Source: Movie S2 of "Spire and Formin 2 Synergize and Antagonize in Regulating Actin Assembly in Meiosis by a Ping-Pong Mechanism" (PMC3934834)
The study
The authors use purified proteins to test how three actin-binding proteins that act in mammalian oocytes, profilin, Spire and formin 2 (Fmn2), affect actin assembly, singly and together. They use bulk fluorescence assays and microscopy of single filaments.

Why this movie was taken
It belongs to a set of single-filament assays comparing different protein mixtures. There are no cells. Actin (rabbit muscle, 10% labelled with Alexa488, bright on a dark background) is at 1 µM with profilin, plus 10 nM Nt-Spire (the N-terminal part of human Spire) and 20 nM FH1D-FH2 (a chimera of the mDia1 FH1 domain and the mouse Fmn2 FH2 domain). Imaging is TIRF, which shows only filaments close to the coverslip. Single grey panel, 16 frames, one every 10 s, so about 150 s; no clock or scale bar is seen in the frames supplied. The full camera field is 512 pixels for 136.7 µm (about 0.27 µm per pixel); whether this smaller movie keeps that scale is unsure.

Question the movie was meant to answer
How do individual actin filaments change in length over time when both proteins are present with profilin and actin, and how does this compare between filaments?

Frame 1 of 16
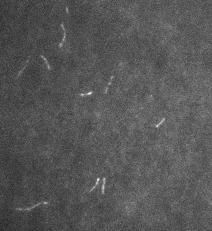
Purified actin is assembling here without any cell to regulate it, so filament behaviour depends on monomer supply and on the proteins at the filament ends. Profilin binds actin monomers, suppresses spontaneous nucleation and blocks addition at pointed ends, so growth should occur almost entirely at barbed ends. In other work, formin FH2 dimers stay on the growing barbed end while FH1 arms deliver profilin-actin; the mDia1 FH1 in this chimera should make that delivery fast. Spire's WH2 domains bind actin monomers and can nucleate filaments, but Spire can also bind barbed ends and hinder elongation. The movie therefore asks whether each end grows freely, is held by Spire, or is driven by formin, and whether individual filaments switch between these states.

Assembly has already begun: about ten separate, mostly short filaments lie near the coverslip, some gently curved, and they differ in length. Their beaded look fits sparse, random incorporation of the 10% labelled actin, while the brightest stretches may be overlapping filaments. Length differences could reflect different start times as well as different rates. Spire and formin are unlabelled, so one frame cannot show which end is barbed or what occupies it; growth over time must reveal that.

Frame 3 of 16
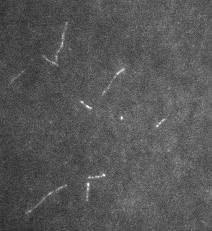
Growth has split into two states. Three filaments (the upper curved one, the central one and the long lower one) each gain a similar length in 20 s, becoming about 1.5 to 2 times longer. Most of the others barely change: the isolated straight filament is essentially arrested, and the bright short one turns without clearly lengthening. All share the same profilin-actin pool, so the difference must lie at the filament ends and not in monomer supply. The fast ends are probably held by formin, with FH1 feeding in profilin-actin; the slow ones may be held by Spire, although small gains on some would also fit free barbed ends.

Filaments swing between frames, including the lower pair, so they are only loosely tethered and it is hard to tell which end grows. The upper filament's lower tip now meets a neighbour, but this is contact between two existing filaments, not branching. The new bright spot could be a fresh nucleus or an aggregate landing.

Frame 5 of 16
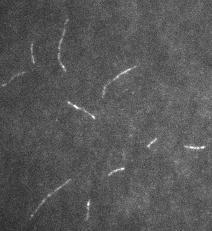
The two growth states persist, so whatever drives the fast barbed ends stays on them for tens of seconds. The upper and central filaments keep elongating, gaining roughly a quarter in 20 s, probably by formin-driven delivery of profilin-actin; the long lower one gains less clearly. The isolated straight filament and the lower pair hold almost the same length even as they drift or swing. That fits Spire-held ends, but it fits free ends as well: in the companion movie with formin alone, short filaments creep at about a tenth of the fast pace, a gain too small to see in 20 s. The pair has now separated, confirming two independent filaments.

The short bright filament breaks the pattern by roughly doubling, nearly all in the last 10 s. That jump exceeds what the fast filaments add, so growth alone is an unlikely explanation. A short rod lay beside it 10 s earlier and is no longer separate, so the two probably annealed or overlapped. A switch to formin-driven growth could still contribute.

The bright filament at the far right entered the field already long, so it drifted in from outside or landed from solution and did not nucleate here.

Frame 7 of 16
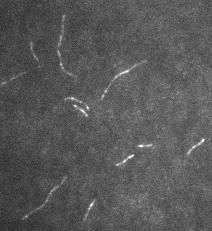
The growth contrast persists: the upper and central filaments each add about a quarter of their length in 20 s, several-fold more than the short filaments. The left-edge filament also looks longer, but it runs off the field and its faint inner part was already visible 20 s before the last note's 10 s step ended, so returning into the TIRF field explains much of the change.

The fast growers are generally dimmer. In other work with yeast formin, profilin prefers unlabelled actin, so FH1 delivery lays down dimmer filament (PMC11773026). That supports formin at these ends, with limits: the slow filament at the upper left is nearly as dim, and the label differs. The central filament's bright stretch was laid down at its growing tip during fast growth, so it does not mark a slow phase.

The short bright filament has separated into two side by side, so its earlier doubling was overlap, not annealing. One then lengthens while its neighbour barely does, a difference probably set at their own barbed ends.

Small gains among the slow filaments argue against permanent capping, and fit slow free growth or intermittent Spire inhibition. The left-edge filament's tip touches a neighbour, which is contact and not branching.

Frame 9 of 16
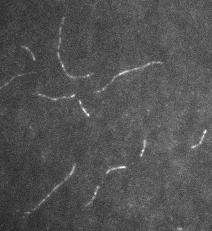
The growing ends can now be placed, and growth is one-sided, as expected if profilin restricts addition to barbed ends. The upper filament's top stays almost still while its lower tip curls out, adding about a fifth in length. The central filament gains a similar amount: its bright stretch keeps its distance from the end nearer the upper filament's tip, while the actin beyond it, on the far side, lengthens. The far end is therefore the barbed one. Both barbed ends are probably carried by formin, with FH1 still delivering profilin-actin; the long lower filament grows more modestly.

The once-overlapping pair makes the clearest comparison. Where they almost touch, one filament keeps its bright end in place while its dimmer far end extends, lengthening by about 40%, nearly all in the first 10 s and hardly at all in the second. Its neighbour gains under 10% from the same monomer pool. The grower thus ran at about the fast pace and then slowed sharply, perhaps through formin binding and then loss or Spire binding, although no exchange is visible.

The short upper-left filament holds its length, consistent with an inhibited barbed end, while the isolated one creeps a little longer, as a free end could. The left-edge filament's tip has parted from its neighbour, supporting contact rather than branching.

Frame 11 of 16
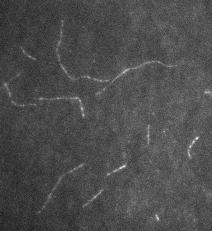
Two filament ends keep elongating at nearly the same steady rate. The upper and central filaments each gain close to a fifth of their length, about the same absolute amount. This suggests equivalent ends, probably both held by formin, in a monomer pool that is not yet limiting. In the central filament, the bright stretch and the dim segment behind it barely change while the opposite tip extends as thin, dim actin, which places the barbed end there. The upper filament's growing tip reaches its side, a contact and not a branch.

Other ends seem to have paused. The long lower filament shows no clear gain, and the recent fast grower in the touching pair adds almost nothing, so its burst may have been brief. Spire rebinding or formin loss could explain this, as could dim tips leaving the TIRF field. The pair now meets at a sharp corner, but annealing is not shown.

The short filaments still add 10% or less. The dim curved strand near the pair probably swung in with the left-edge filament, since its length appeared too quickly for growth.

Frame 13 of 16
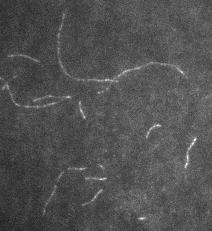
One more barbed end has probably switched from arrest to fast growth. The short filament at the upper left, which had held its length for about a minute, lengthens by roughly 60%, with more of the gain in the second 10 s. It adds about as much as the upper and central filaments, which each grow by 10 to 15%. Three ends with such different filament lengths share a similar rate, which fits formin delivering profilin-actin at each. Formin may have replaced Spire on the newly active end. Free growth after Spire left would be about tenfold too slow, judging by the creeping short filaments; a hidden segment entering the TIRF field could contribute.

The bright right-hand filament makes a shorter run: nearly static before, it gains about a third in the first 10 s, at the same fast pace, then almost nothing in the next 10 s. A formin that leaves, or an end that formin and Spire contest, would look like this.

The left-edge filament's inner tip also advances quickly, though sliding may exaggerate this. The long lower filament still gains nothing clear, so its pause is sustained, and the lower pair and isolated short filament creep at most.

The sharp-cornered pair has parted, ruling out stable annealing, and the upper filament's tip now crosses its neighbour, confirming contact without branching.

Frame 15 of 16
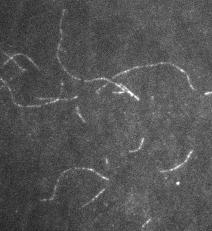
Barbed ends are still growing at different rates, and one has restarted. The bright right-hand filament, paused through the first 10 s, gains about a fifth in the second through a dimmer lower tip, at the same pace as the established fast growers. Having run, stopped and run again, this end fits repeated exchange between a formin-driven and an inhibited state, though neither protein is visible. The upper-left filament keeps growing after its switch, by about 30%, though its outer tip briefly leaves the field.

The central filament gains about 15%, again only beyond its far tip: a bright spot near that end stays a fixed distance from the other end while new actin extends past it. The barbed end is thus the same one as before. The short curved filament swings and gains too little to separate a slow free end from an inhibited one.

The long lower filament's apparent extension is probably not renewed growth: it met its short bright neighbour, and the joined length roughly equals their sum. Overlap, end contact or annealing would all look like this.

The bright stretch at the upper filament's tip is a filament that arrived already long and now lies alongside it, obscuring its growth. A second newcomer crosses the upper-left filament; neither is branching.

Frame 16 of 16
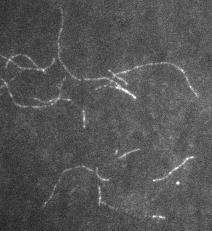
Barbed ends still sit in separate fast and slow states as the movie ends. The central filament again extends beyond its bright mark, while the bright right-hand filament gains about 20%. In absolute terms they add nearly the same length in these 10 s, roughly 2 µm if the camera scale holds, which supports equivalent, probably formin-driven ends and a monomer pool still able to feed fast growth.

The short curved filament straightens and the short bright one left from the old pair rotates, and neither clearly lengthens. They may differ in history: the rotating one has kept its length for over a minute, as a Spire-held end would, while the straightened one has crept steadily longer, as a free end would. Stalls also occur among short filaments in the formin-only companion movie, so neither assignment is secure.

The long lower filament has separated from its bright neighbour, and the two lengths still sum to the joined length. Overlap or end contact therefore explains their meeting better than annealing, although breakage is possible.

At the upper left, the newcomer and the resident filament meet, so neither's growth can be measured. The dim arm at a sharp angle below the lower filament could be new growth or a separate filament; it does not establish branching.

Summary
Profilin limits actin growth to barbed ends, so what occupies each barbed end should set filament length. Filaments sharing one monomer pool behave in two main ways. From 0 to 120 s the upper and central filaments elongate steadily, from about 26 to 118 and 20 to 105 movie pixels, roughly 0.75 pixel/s each. If the camera scale holds, that is about 0.2 µm/s, or some 70 to 75 subunits/s. This fits formin FH2 riding the end while FH1 delivers profilin-actin. Short filaments creep about ten- to twentyfold slower or stall. Such creep is what a free end would give, so slow growth alone does not show Spire.

States change. The upper-left filament holds its length from about 40 to 100 s, then grows at nearly the fast rate. The right-hand one runs at 100–110 s, pauses for 20 s and runs again. In reverse, one of the central touching pair grows fast until about 70 s and then stays nearly constant, and the long lower filament shows no clear gain after about 80 s. The left-edge filament is still extending at 120–150 s. Growth is one-sided: bright marks in the upper and central filaments keep their distance from one end while the other advances. Contacts show no demonstrated annealing or branching.

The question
The movie largely answers how lengths change: filaments differ about tenfold under identical conditions, with near-linear fast growth in two (frames 1, 5, 9 and 13), slow-to-fast switches (frames 11–13 and 14–16) and fast-to-slow ones (frames 7–9). It does not show which protein causes each state. In the companion movie with formin alone, short filaments creep at an overlapping rate and the few fast ones run at a rate similar to or somewhat below that here, so Spire is not needed for either state. Fast runs look commoner with Spire present, though these are single fields. In the Spire-only companion movie, capped filaments stop outright, so the upper-left filament's arrest then run best fits Spire giving way to formin. Other work reports that Spire caps barbed ends, recruits formin 2 through its KIND domain and is then displaced (PMC4506460). Neither protein is labelled here and the scale is unconfirmed. Swinging, overlap and filaments leaving the TIRF field blur some lengths, especially at frames 14–16.

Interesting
1. Slow ends may not be Spire-held. The isolated short filament nearly doubles over 150 s despite looking almost static between frames, and short filaments without Spire do much the same. Most slow ends may simply be free, with Spire present only in flat stretches such as the upper-left one. Confidence is moderate, since stalls also occur without Spire. Faster imaging across Spire doses, with labelled Spire, would distinguish free growth from intermittent capping.

2. Fast-growing filaments are often dimmer than short ones, as reported where profilin and a formin's FH1 favour unlabelled actin (PMC11773026). The rule is loose here: the upper-left filament was nearly as dim while arrested, and the central one laid down a bright stretch during fast growth. Confidence is low to moderate, since height above the coverslip also changes brightness. Comparing intensity with local growth rate, with formin omitted or with actin labelled at another residue, would test this.

3. The right-hand filament's run, pause and run, and the long stops after fast growth elsewhere, suggest that ends exchange occupants within tens of seconds. Formin may leave and Spire bind, or both may share the end with formin stalled. Confidence in the stops is moderate, in their cause low. Two-colour imaging of labelled Spire and formin at tethered filament ends would separate replacement from co-occupancy.

